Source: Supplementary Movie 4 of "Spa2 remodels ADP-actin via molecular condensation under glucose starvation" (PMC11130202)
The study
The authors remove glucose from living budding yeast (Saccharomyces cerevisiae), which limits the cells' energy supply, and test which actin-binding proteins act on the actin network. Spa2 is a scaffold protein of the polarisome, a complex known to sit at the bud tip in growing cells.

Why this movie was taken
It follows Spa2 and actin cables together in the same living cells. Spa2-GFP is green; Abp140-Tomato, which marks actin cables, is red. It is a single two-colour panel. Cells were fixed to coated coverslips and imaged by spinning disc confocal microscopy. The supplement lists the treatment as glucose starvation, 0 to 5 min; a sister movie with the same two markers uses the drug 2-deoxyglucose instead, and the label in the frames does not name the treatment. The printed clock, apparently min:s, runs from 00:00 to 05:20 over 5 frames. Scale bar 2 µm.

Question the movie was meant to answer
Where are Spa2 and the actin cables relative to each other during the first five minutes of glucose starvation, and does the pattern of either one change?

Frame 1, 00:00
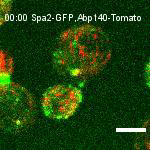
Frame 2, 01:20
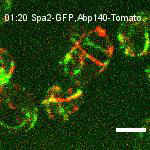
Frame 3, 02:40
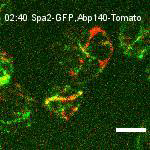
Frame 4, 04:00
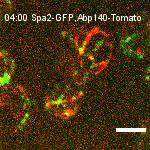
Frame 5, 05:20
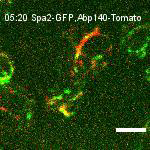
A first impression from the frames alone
Actin comes first and Spa2 loads later on three separate bundles. In three structures Abp140 is strong before Spa2 is. The middle of the round cell's cable is Abp140-rich at 01:20, and Spa2 there roughly doubles by 02:40 with Abp140 unchanged. The round cell's lower clump is mostly Abp140 at 02:40, holds some Spa2 at 04:00 and carries it along most of its length at 05:20. The central arc is Spa2-poor at 04:00 except at its inner end and has Spa2 points along its middle at 05:20. This order suggests that Spa2 is recruited to existing, possibly ageing filaments rather than building them. One possible cause is a growing ADP-rich or slowly recycled filament population as ATP falls. Tomato bleaching could mimic the later two cases, but not the cable middle between 01:20 and 02:40.

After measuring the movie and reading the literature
Spa2-poor gap shifts on one actin cable
In starving yeast, the Spa2-poor middle of one actin cable gains Spa2 within 80 seconds while the cable's total Spa2 stays flat; the other two structures named do not show a clean actin-first order, so this movie cannot tell whether Spa2 loads onto old actin.

What fails comes first. The claim that Spa2 loads onto older actin needs a net gain of Spa2 on the cable, a direction in time, and a view of the onset. The cable gains none: its total Spa2 at 02:40 is 0.95 to 1.04 of that at 01:20 over twelve ways of measuring. In Movie 4, patches going from actin-only to both proteins do not significantly outnumber the reverse (5.2, interval -1.6 to 13.1). The onset is not filmed, because Spa2 is already on cables at 01:20.

What is seen is narrower. In the middle of one cable in the round cell, Spa2 rises from 34 to 84 while Abp140 changes from 161 to 153. That is far above noise and cannot come from red bleaching. But the ends lose Spa2, and the Spa2 profile matches the earlier one better after a shift of about 0.3 µm along the cable (r 0.94 against 0.61). Displacement or spreading fits this better than fresh loading.

Of the three named structures, none shows a clean actin-first order throughout. The lower clump forms where a Spa2-rich, Abp140-poor spoke already stood, and both signals then rise together. The central arc does gain two Spa2 spots on bright actin, yet its inner base carried Spa2 early and lost much of it later as Abp140 rose. An inner band of Spa2 with little actin never gains actin.

Some evidence favours the first reader. Actin-only patches gain the partner more often than Spa2-only patches: 17% against 9% here, and 29% against 4% in the 2-deoxyglucose movie. In that sister movie the first interval also shows a net forward excess (7.2, interval 1.6 to 14.1), but the last interval is absent or reversed. These are a few cells and two movies, with no unstarved two-colour control.

The idea is already in print. The Discussion attributes bundles to new ADP-actin together with "crosslinking of pre-existing aging F-actin via on-site accumulation and condensation of Spa2". Cells lacking Spa2 do not show the rise in cable signal, so recruitment "rather than building" is too strong. Asked which event comes first, the authors replied that 30-second imaging could not resolve it. Fig. 1h,i and Supplementary Fig. 3b show static overlap only. MISP is another bundler known to prefer aged actin.

Cause, nucleotide state and filament age are untested. What is left as new is one cable over two frames, too little to generalise. Fast, bleach-corrected two-colour stacks starting before glucose removal would decide it.

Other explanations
(a) Net recruitment of Spa2 to existing, possibly ADP-rich actin (first reader; one branch of the authors' model). For: arc spots; partner-gain asymmetry in both movies; early interval of Movie 5. Against: no net gain on the cable; Movie 4 forward-minus-reverse includes zero; last interval of Movie 5 reversed; Spa2 already present at the clump site and arc base. About 25%.

(b) A different, Spa2-rich bundle crosses or replaces part of the cable, or focus changes. For: the ridge moves 1-2 px; 80 s sampling. Against: the cable keeps its ends and shape between 01:20 and 02:40. About 12%; poorly separable from the best explanation.

(c) Bleaching, display scaling or channel shift. For: cable Abp140 falls 6403 to 2559 by 05:20; red background jumps at 04:00. Against: the cable and arc changes are rises in green; channel shift at most 0.5 px. About 3% for the cable middle; it can distort any G/R claim after 02:40.

(d) Spa2 first, building actin. For: lower spoke and arc base. The paper reports no bundle increase in spa2-deleted cells (Fig. 1f; a check, Supplementary Fig. 2c), so Spa2 is needed for the response, which speaks against "rather than building them" but does not give the order. Against: few Spa2-only patches become double-positive. Not excluded, because onset is before 01:20.

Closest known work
Nearest: PMC11130202 (source, opened): proposes Spa2 accumulation on pre-existing ageing F-actin plus new ADP-actin assembly, so the idea is not new. Left over: a per-cable reading of one cable (gap fills, total flat), too small to count as a finding.

PMC11101845 (opened): the bundler MISP prefers aged, ADP-rich F-actin. Same principle, different protein and cell type.

PMC5349148 (opened): Abp140 cables persist in live glucose-depleted yeast. Shows that cables are available; Spa2 was not in the passages read.

PMC6838200 (not opened, abstract only): Spa2-mediated condensation of Aip5. Different question.

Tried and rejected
Pixel lead-lag partial correlations were inconsistent: R(t)->G(t+1) 0.28, 0.06, -0.10 in the round cell; 0.04, -0.10, 0.02 in the central cell; 0.48, 0.18, 0.13 in the Movie 5 mother cell; 0.04, -0.13, -0.10 in the Movie 5 left cell. A single-grid census gave no clear difference in Movie 4. Fisher p values about 0.01 are not used: patches are correlated. The pooled net index in a check (15.4, CI 1.6-30.5) mixed in losses of red signal, so bleaching inflates it; a check replaces it per movie, and Movie 4 alone then fails to exclude zero. My first version said the early trend was present in both movies; that is withdrawn for the forward-minus-reverse test. Channel misregistration rejected. Frame 00:00 not used: no matching discrete cable. MOESM7 is listed as Spa2-GFP but labelled Abp140-3GFP in its frames; not used as evidence.

